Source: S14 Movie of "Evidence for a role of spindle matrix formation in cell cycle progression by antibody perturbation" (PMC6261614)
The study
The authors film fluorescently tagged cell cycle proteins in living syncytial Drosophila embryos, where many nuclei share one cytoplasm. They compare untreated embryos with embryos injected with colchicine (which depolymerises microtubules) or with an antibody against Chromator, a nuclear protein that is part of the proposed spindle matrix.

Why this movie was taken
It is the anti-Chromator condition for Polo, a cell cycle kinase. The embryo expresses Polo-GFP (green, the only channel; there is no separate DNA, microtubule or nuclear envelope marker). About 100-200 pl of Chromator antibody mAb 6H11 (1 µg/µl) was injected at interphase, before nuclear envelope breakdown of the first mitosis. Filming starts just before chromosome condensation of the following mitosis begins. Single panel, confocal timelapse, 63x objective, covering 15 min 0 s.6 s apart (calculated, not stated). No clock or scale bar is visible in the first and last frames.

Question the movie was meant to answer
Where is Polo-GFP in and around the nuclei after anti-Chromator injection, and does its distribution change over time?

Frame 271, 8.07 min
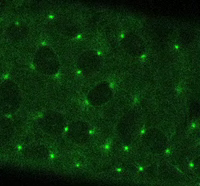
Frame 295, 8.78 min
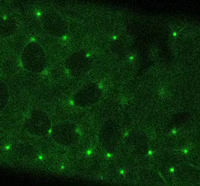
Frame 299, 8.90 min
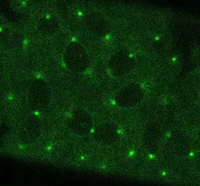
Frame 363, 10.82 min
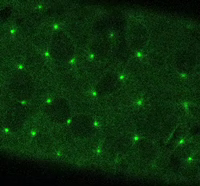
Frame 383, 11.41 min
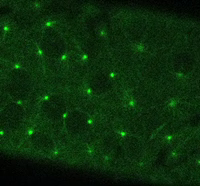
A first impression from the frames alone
Two separate pairs of nuclei each appear to share one centrosome. Seen: besides the shared centrosome already noted between two lower nuclei (from about 4 min), a second Polo spot sits at the junction of the tall oval nucleus and the nucleus below it. It appears to serve as the lower centrosome of one and the upper centrosome of the other from about 7.3 min to the end, and is clear in the close-ups at 12.25-13.7 min. Two examples make a single focus accident less likely. Inference: these nuclei may have too few centrosomes, or one centrosome may bridge two nuclei, perhaps after a failed or distorted previous mitosis following injection. Such nuclei would be expected to form linked or monopolar spindles if they entered mitosis.

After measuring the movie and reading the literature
Two pairs of nuclei share one centrosome
In one fly embryo held before mitosis by an antibody against Chromator, two pairs of neighbouring nuclei each show three centrosome spots instead of four, with the middle spot pressed against both nuclei, while another nucleus nearby has three spots of its own.

What could not be tested comes first: no depth series below the nuclei, no centriole marker, no film of the preceding mitosis and no control-antibody Polo-GFP embryo. Cause and mechanism are therefore open.

A syncytial nucleus about to enter mitosis normally has two centrosomes. In this antibody-arrested embryo, two pairs (four nuclei, one embryo) show three spots per pair, the middle one between the nuclei. After correcting 14-pixel jumps, the spot between C and D was tracked in 502 of 503 frames and that between A and B in 289 of 300 frames from 204. From frame 236 for C/D, and in 404-485 for A/B, the spot is about 5 pixels from both rims, like an ordinary centrosome and its own nucleus. Before frame 236 the distance to C was mostly unmeasurable, and B's outer spot is followed only from frame 409. The first reader's observation holds; the early start for C/D does not.

Could each spot be two? Its brightness is not doubled and its long axis is no longer than others'. Both are more elongated than most spots, as expected when squeezed between dark nuclei, though this also counts for two touching spots. A weak second peak appears beside C/D in 10 of the last 11 frames; the unshared spot on D shows one in 8 of the same frames, suggesting blur, without excluding a late split. Focus jumps from shallow planes to the nuclear equator reveal no missing centrosome.

Is it only crowding? Two nuclei 0.67 radius apart at frame 140 have two spots each and share none, and the closest pairs in the untreated movie, 0.80-0.92 radius apart, share none. C/D gaps are 0.72 and later 0.51, so the match is incomplete. In the untreated movie many nuclei had only one spot detected, so it is a weak control.

Nucleus T carries three centrosomes tracked throughout. A surplus there beside shortages in two pairs favours uneven allocation, or detachment and recapture, over a general shortage. That is inference.

The source paper describes where Polo is and draws two centrosomes on each arrested nucleus; S2 Fig draws only unperturbed mitosis. Spindles sharing one organising centre are documented in parthenogenetic D. ananassae, and cited there for embryos with defective centrosomes. Reduced Polo or PP2A-Tws detaches centrosomes, which can be recaptured. What is left as new is a live, pre-mitotic example in one embryo: a new case of a known kind, of modest interest.

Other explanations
1) A fourth centrosome hidden below (about 0.2). For: single plane, curved edge, B and its outer spot enter focus late. Against: none appears from shallow planes to the equator, where the other spots lie; it must happen twice. 
2) The spot belongs to one nucleus; the other is merely crowded against it and has lost its own (about 0.15). For: the rim distance to C is unmeasured before frame 236, and the C/D gap shrinks from 0.72 to 0.51 radius. Against: rim distances are then equal and steady. Polo alone cannot separate this from true sharing. 
3) Two unresolved centrosomes (about 0.05). For: elongation and the weak second peak at 493-503. Against: intensity not doubled, wide axis not enlarged; S12 telophase spots 4-7 px apart are resolved. 
4) Drift or splice artefact: rejected; spots persist through all jumps.

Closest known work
Nearest opened: PMC9910410. Two spindles in tandem share one MTOC in parthenogenetic D. ananassae (category 2, 27.1%); its discussion says spindles close together in early embryos with defective centrosomes often share an MTOC ('trains or rosettes', citing Megraw 1999 and others, not opened). Same: one organising centre for two neighbours. Left as new: seen live, before envelope breakdown, on intact nuclei, in a Chromator-antibody embryo, beside a three-spot nucleus. 
PMC3154958 (opened): reduced Polo or PP2A-Tws detaches centrosomes, which can be recaptured; it supplies a possible route, not sharing, in the passages read. 
PMC5004617 (opened by keyword): nothing on sharing found. PMC9210305, PMC10911390: search results only.

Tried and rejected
Two blended centrosomes; focus accident; drift or splicing; crowding alone (few pairs, not fully matched). A possible third shared pair at the lower right (frames 268 and 305) was not counted: unequal rim distances (8.2-8.5 and 5.8-6.4 px) and poor segmentation. A field-wide ratio of spots to nuclei was not used because nuclei lie at different depths. S2 tubulin asters were too blurred to assign.

